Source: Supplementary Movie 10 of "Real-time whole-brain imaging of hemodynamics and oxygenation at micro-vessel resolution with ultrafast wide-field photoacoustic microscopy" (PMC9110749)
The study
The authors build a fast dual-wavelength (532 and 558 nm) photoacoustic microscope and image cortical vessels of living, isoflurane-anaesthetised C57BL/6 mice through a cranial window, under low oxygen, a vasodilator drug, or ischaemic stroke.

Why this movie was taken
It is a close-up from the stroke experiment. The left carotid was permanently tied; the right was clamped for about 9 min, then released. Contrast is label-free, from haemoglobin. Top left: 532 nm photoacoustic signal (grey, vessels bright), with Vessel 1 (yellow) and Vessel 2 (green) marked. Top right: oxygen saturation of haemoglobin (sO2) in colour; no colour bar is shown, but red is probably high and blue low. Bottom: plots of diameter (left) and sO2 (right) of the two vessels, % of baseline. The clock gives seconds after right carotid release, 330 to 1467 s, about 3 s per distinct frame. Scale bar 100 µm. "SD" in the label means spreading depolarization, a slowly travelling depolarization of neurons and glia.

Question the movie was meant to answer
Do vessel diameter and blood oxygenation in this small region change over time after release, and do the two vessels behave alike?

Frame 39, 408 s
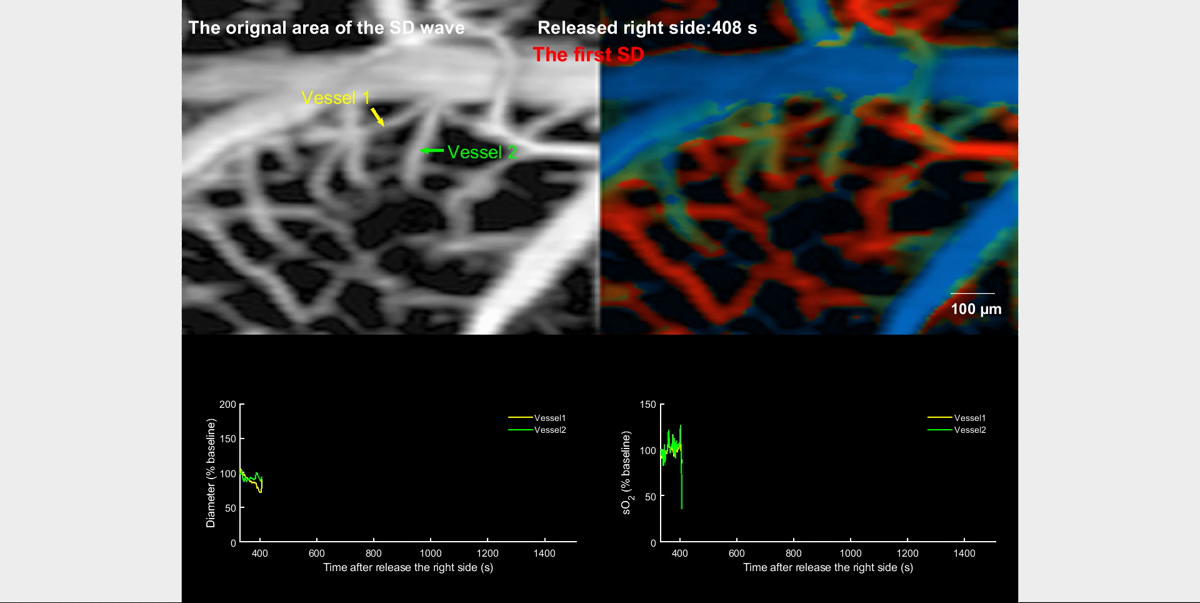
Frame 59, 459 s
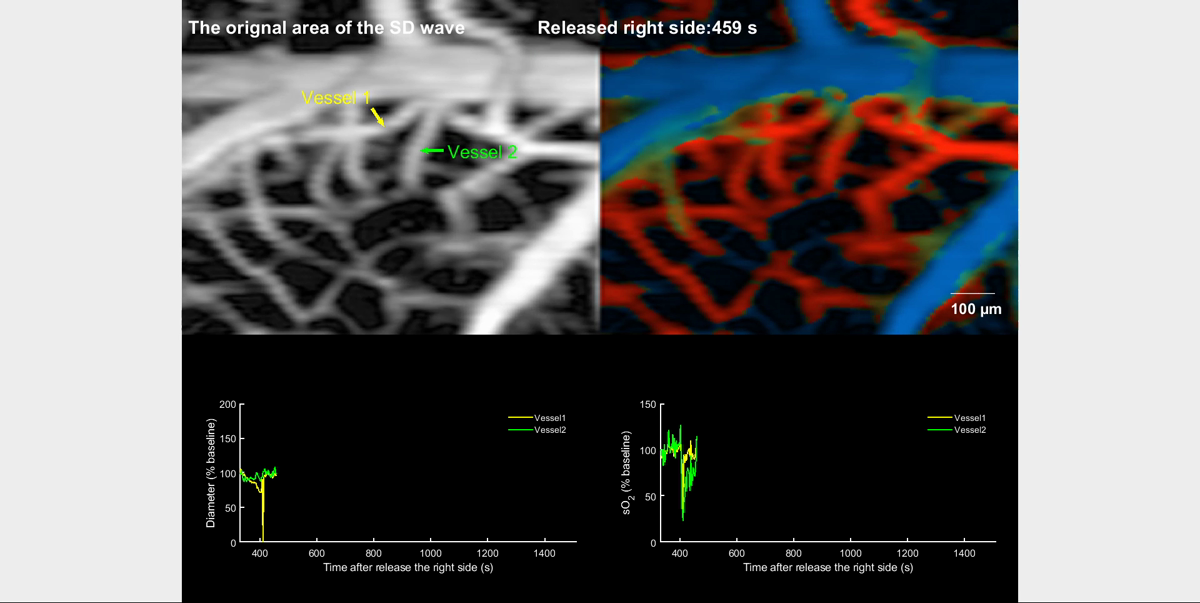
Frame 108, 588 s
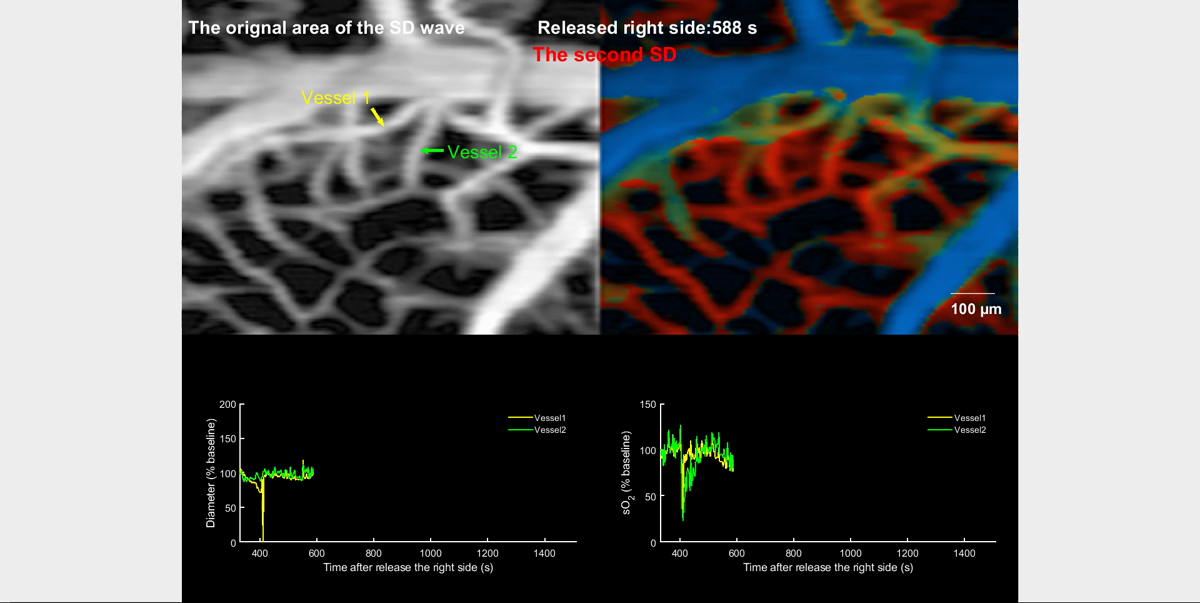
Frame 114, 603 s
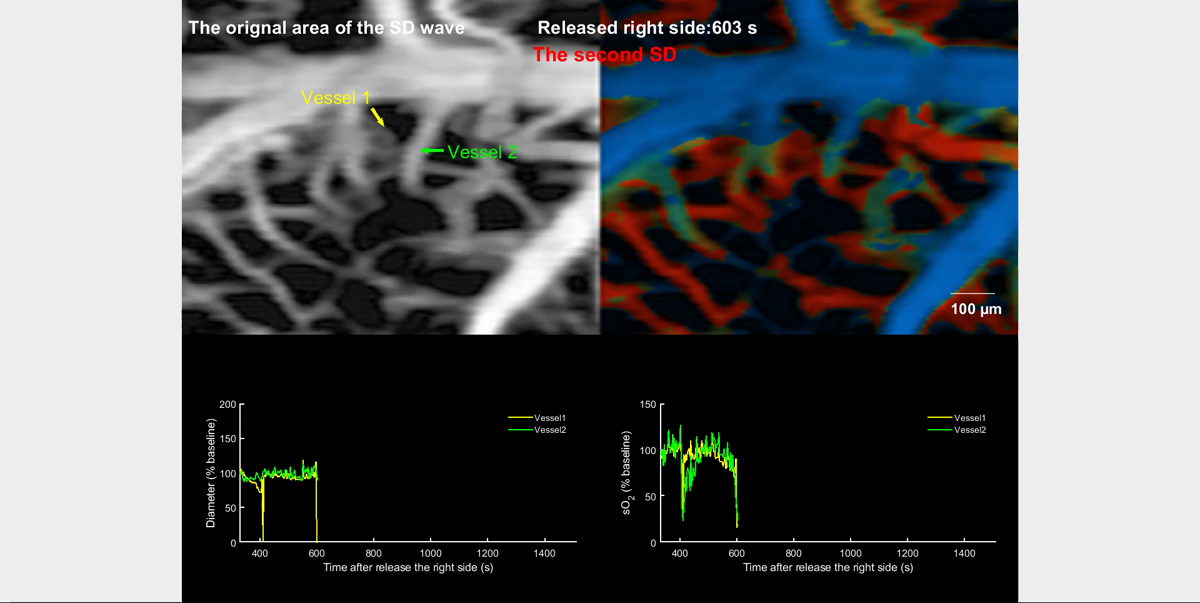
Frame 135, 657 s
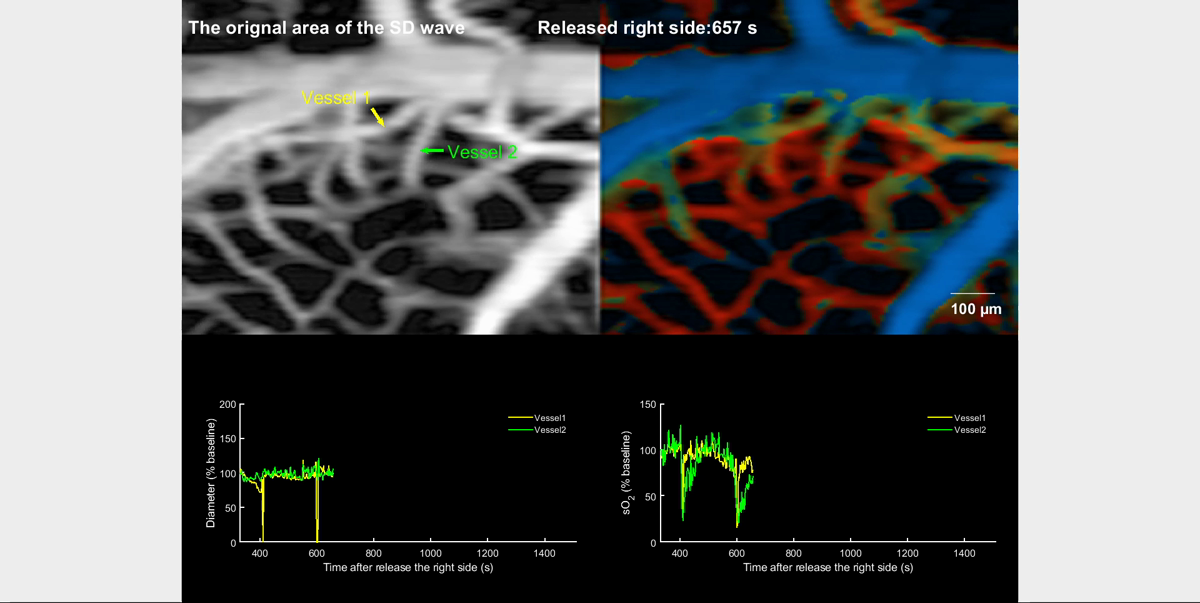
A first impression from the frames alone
Deoxygenation appears at the trunk end of the draining branches while their tips stay oxygenated, which could mean venous reflux. Seen: when feeders fade, the side branches take on low sO2 next to the wide trunks, while ends nearer the mesh often stay high (408, 786, 1062 s). At 1239-1242 s most of Vessel 2 reads nearly as low as the trunk but its tip is still high. Vessel 2 stays filled and its sO2 falls within about one 3 s step. Established: a surface venule exchanges little oxygen itself, so so fast a fall needs its blood to be replaced or its upstream source to desaturate very fast. Inference: when arteriolar inflow and pressure collapse, trunk blood may slip backwards into the side branches. This would also explain why Vessel 2 keeps its calibre. Alternatives are a deep ascending venule joining near the trunk and delivering depleted blood, or overlap with trunk signal, since a weaker gradient already exists at baseline.

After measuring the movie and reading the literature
Branches lose oxygen; backward flow not shown
In all five stroke-related depolarizations the small branches joining a large brain-surface vein read low in oxygen along most of their length while their far tips stay red, but the border sits at the same place every time and a similar pattern appears without a depolarization, so the movie does not show blood flowing backwards.

The test that would decide between reflux and forward flow, red-cell direction, cannot be made from this movie, and a 3 s frame would miss any reflux faster than about 60 um/s. What follows is therefore a judgement on indirect evidence from one field in one animal.

The observation holds. In 5 of 5 spreading depolarizations (SDs) Vessel 2 turns low in oxygen from the trunk outwards for most of its length while its tip stays red. Three of four measured branches do this; the fourth is already low at baseline. Vessel 2 goes from 0.66-0.72 to 0.36-0.44, over two to three frames rather than one, with a slower run-in before SD2. Colours clip near 0.35 and 0.73, so trunk-like and oxygenated are bounds.

The reflux reading is not supported. The border lies at 76-81 px in 10 of 10 trough frames, is about 7 um wide and sharper than the 10 um optics, at constant brightness. Near and far parts change together at lag zero, and the test recovers an imposed one-frame delay. The far part is higher on recovery, as forward washout gives, though washout of refluxed blood would look the same. Against my reading, the trunk end is low first in SD1 and SD3 and the trunk-first lag is slightly stronger than the reverse; clipping and the baseline gradient confound both.

A similar look occurs without SD in 2 of 4 other movies: branches blue by the trunk with dim red fragments in bilateral occlusion, and large vessels leading with red end-caps on fine ones at hypoxia onset. The stroke close-up showed no matching brightness trend.

The likeliest reading is ordinary: arterioles close, flow slows, extraction rises and branch blood is depleted, as the authors say for the region. The fixed border may be a junction, since side vessels meet Vessel 2 there, an overlap in the maximum-amplitude projection, or a processing seam, since two of three branches step on nearly the same row. I cannot separate these. Trunk blur cannot explain 175 um of low oxygen; dim-pixel bias cannot explain a step at constant brightness.

Fig. 5b,c already shows the pattern and Fig. 5i,j the flat diameter with falling sO2; the text read discusses neither gradient nor flow direction. Searches found no venous reversal in SD. Reflux stays possible at about 8-10%.

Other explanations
1. Venous reflux from the trunk, about 10%. For: lowest at trunk end, calibre kept, near-trunk sO2, trunk end low first in SD1 and SD3. Against: no resolved front, same border in 10 of 10 trough frames, similar pattern without SD. Not excluded: reflux above about 60 um/s fills 180 um within one frame; a junction could stop it at a fixed place; distal-first recovery also fits washing refluxed blood out.
2. Depleted blood entering part-way from an ascending venule or side vessel: about 30%, a sub-case of the best explanation. For: sharp fixed border near visible side vessels. Against: junctions of B and C not resolved.
3. Trunk blur alone, under 5%. Against: low sO2 reaches about 175 um, optics 10 um.
4. Loss of overlapping red arteriolar signal exposing venous blood, about 5% alone, possible at the top of Vessel 2. Against: none visible over its mid part, where PA changes little.
5. Whole fall an unmixing artefact, about 5%. Against: bright pixels, five repeats, hypoxia as positive control.

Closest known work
PMC9110749 (opened; nearest): same data; reports the constriction and sO2 fall and prints the pattern. New here: only the profile along the branches, the fixed border, and the lack of support for reflux. PMC3743836 (opened, passages): model in which oxygen falls in spreading depression even without constriction and further with it; same mechanism, no single-venule data. PMC13595085 (opened, passages): noise-dominated photoacoustic pixels give spurious sO2; different system. PMC12340613 (opening only): brief capillary stalls cause rapid hypoxia. PMC9714680 (opening only): Doppler of penetrating vessels in spreading depolarization, rats, no sO2 mentioned. PMC2850576 (haemoglobin desaturation in spreading depression; title from a reference list) could not be opened. Searches for venous reversal gave no direct match among listed results.

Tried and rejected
Travelling front (imposed 1-frame shift as control): none resolved, weak against fast reflux. Trunk-first onset (SD1, SD3): present, but confounded by colour floor, ceiling and baseline gradient, so undecided. Dim-pixel bias as full cause: rejected (step at constant PA; hypoxia turns dim pixels blue). Trunk blur as full cause: rejected by distance. Processing seam: open (2 of 3 branches share a row; no PA break there). Repeated frames: about 55 found; excluded from the lag test. MOESM8 brightness table: no trend, registration unverified.

